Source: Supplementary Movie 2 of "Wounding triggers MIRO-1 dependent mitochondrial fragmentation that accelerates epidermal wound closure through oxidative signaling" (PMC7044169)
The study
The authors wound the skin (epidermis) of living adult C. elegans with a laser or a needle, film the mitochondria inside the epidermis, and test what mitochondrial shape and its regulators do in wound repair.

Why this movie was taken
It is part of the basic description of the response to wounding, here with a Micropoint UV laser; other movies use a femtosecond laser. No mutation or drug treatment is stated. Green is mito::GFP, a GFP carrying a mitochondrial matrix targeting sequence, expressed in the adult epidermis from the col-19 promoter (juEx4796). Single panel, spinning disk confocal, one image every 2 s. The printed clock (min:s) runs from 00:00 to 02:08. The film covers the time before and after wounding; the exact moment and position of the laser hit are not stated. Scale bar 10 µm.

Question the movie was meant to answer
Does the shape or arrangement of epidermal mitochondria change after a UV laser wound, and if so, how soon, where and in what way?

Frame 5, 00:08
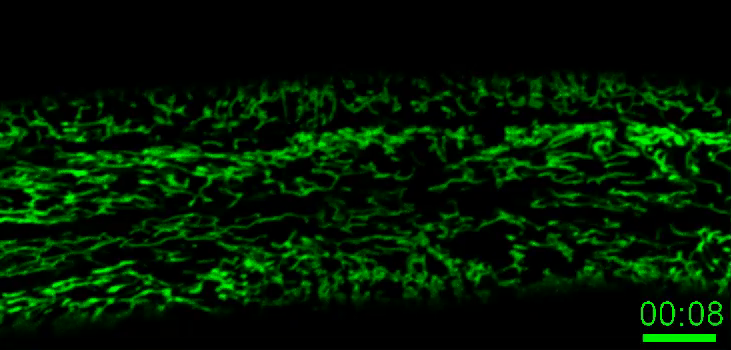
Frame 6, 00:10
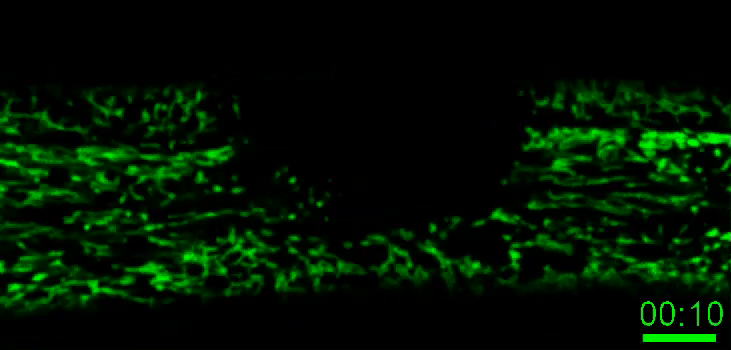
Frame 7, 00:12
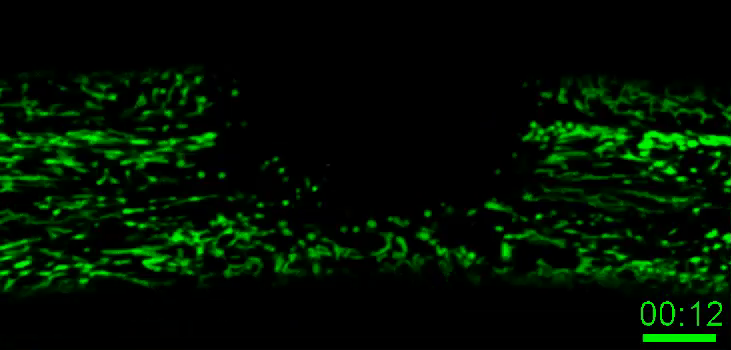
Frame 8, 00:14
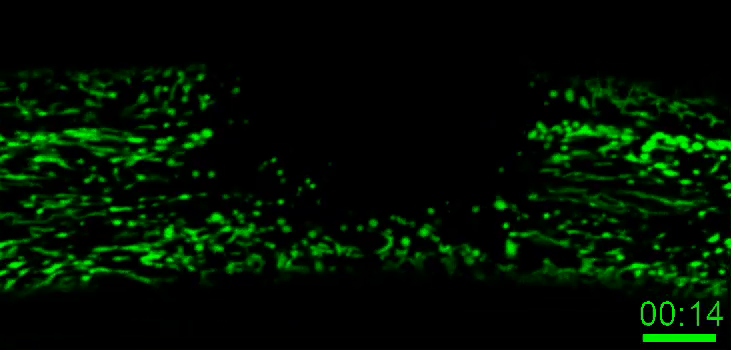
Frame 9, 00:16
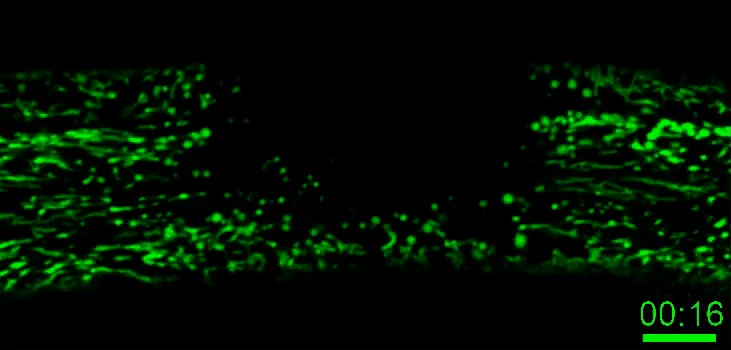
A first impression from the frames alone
A distant patch fragments in the first frame after the hit, before nearer tubules. Seen: at 00:10 a branched group far from the margin is already separate puncta, while many tubules between it and the wound are still long; some of those break only from about 00:22. A trigger that weakens smoothly from the wound should hit the nearer ones first. Inference: the signal may cross the field in under 2 s and meet local differences in susceptibility (Ca2+ stores, plasma-membrane contacts, calibre), or the patch may have its own source, such as stray laser light, a pressure wave or a second Ca2+ entry site. The first post-hit frame is blurred, but the puncta persist at 00:12 and 00:14.

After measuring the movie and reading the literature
Distant mitochondria break before nearer ones, once
In one laser-wounded worm, on one side of the wound, a small group of skin mitochondria about 22-28 micrometres from the wound edge was already in pieces in the first picture after the hit, while many mitochondria in between stayed long for roughly 10 seconds or more; the cause is untested.

What cannot be tested comes first: this film has no calcium signal, no z-stack and no view beyond its right edge, so the cause is open. The finding is one patch, on one of two sides of one wound, in one animal; 0 of 3 movies fast enough to test it repeats it (1, 5, 11), and only Movie 5 was measured.

The order itself is there. At 00:10, the first frame after the hit, a branched group 22-28 µm from the margin is separate dots while many tubules nearer the wound are long. In the lower group the area in round objects goes from 0.19 to 0.68 and then 1.00; in the same rows at x 540-650 it is 0.22-0.24 and then 0.02-0.19, reaching about 0.3-0.5 only after 12-32 s more. Simulated blur leaves this group at 0.19-0.21. The upper group is less secure, since blur alone gives up to 0.52.

Several measurements weaken the story. The roundest window before the hit (0.40) already lay at the patch. The wound margin breaks early too, so the order is U-shaped. A looser threshold over whole columns shrinks the effect to 0.08-0.21. Roundness climbs to the frame edge, so the far side is unseen. Width and brightness do not predict early breakup.

I lean, at about 40%, to a signal that crosses the field within one frame and meets mitochondria of different readiness. Uneven response between bands is seen here and in Movies 5, 6 and 11, but on the right of Movie 5 breakup falls off with distance. A second source outside the frame and a shift of optical section are about 25% each.

The paper reports breakup out to about 70 µm with this laser, so the place is ordinary; only the order is unusual. It scores farthest distance and does not plot time against distance. Fig. 1c and Supplementary Fig. 1 were opened; figures of other strains were read as captions only. The nearest review says the injury site breaks first and surroundings follow; fly laser wounds give radial damage zones. What is left as new is one early distant patch, worth a wider, faster film, not a rule.

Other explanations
1. Second source at or beyond the right edge (stray laser light, cuticle tear, pressure effect, second Ca2+ entry), about 25%. For: roundness rises to the edge and the patch lies on both sides of the thin band; bubbles appear at the hit in Movies 5 and 9, and pulsed-laser bubbles tear membranes at once in fly skin. Against: no second dark hole in view; fly damage zones fall with radius. Untestable here.
2. Change of optical section or cell orientation when the worm jerked, about 25%. For: large motion and blur at frame 6, registration 0.42, compact group already at that spot before the hit. Against: thin tubules beside it stay long and sharp, dots remain for at least six frames. Not excluded without a z-stack.
3. Blur, dimming or edge clipping, about 5%. Rejected for the lower group (0.19-0.21 simulated against 0.68); not fully for the upper group in frame 6. The edge was there before the hit as well.
4. Cell identity, about 5% as the whole cause: the thin band may be seam and the patch hyp7 (inference; no junction marker). It cannot explain lagging tubules in the patch's own rows.
5. An ordered front missed between frames: cannot alone leave nearer tubules long for over 10 s; needs local delay as well.

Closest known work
Nearest: PMC7044169 (source; opened in passages): same response and reach; gives extent, not breakup order.
PMC9712903 (opened in passages): review; local network first, surroundings within minutes. Left as new: one patch that breaks before nearer tubules in its rows.
PMC8476025 (opened in passages): fly pulsed-laser wounds; immediate Ca2+ entry through torn membranes, damage ordered by radius; no mitochondrial shape.
PMC7855202 (opened in passages): review; time course only, no spatial order.
PMC13627768 (opened in passages): mitochondrial pearling review; Ca2+-induced pearling in seconds; no wound.
PMC7225088, PMC3629559: search abstracts only, not opened.

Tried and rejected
Tile tracking across the hit: poor matches, rough guide only. Column bands with a looser threshold: effect small. Tubule width or brightness as the cause: no relation. Blur as the cause: rejected for the lower group only. Distance-reversed order as a rule: absent on the left of this movie (rho 0.20) and on the right of Movie 5. Movie 1 spreads broadly outward, though unevenly, by eye. Movies 6 (10 s) and 9 (5 s) sample too slowly. Seven searches turned up no paper with this order in titles and openings; not finding it is weak evidence.

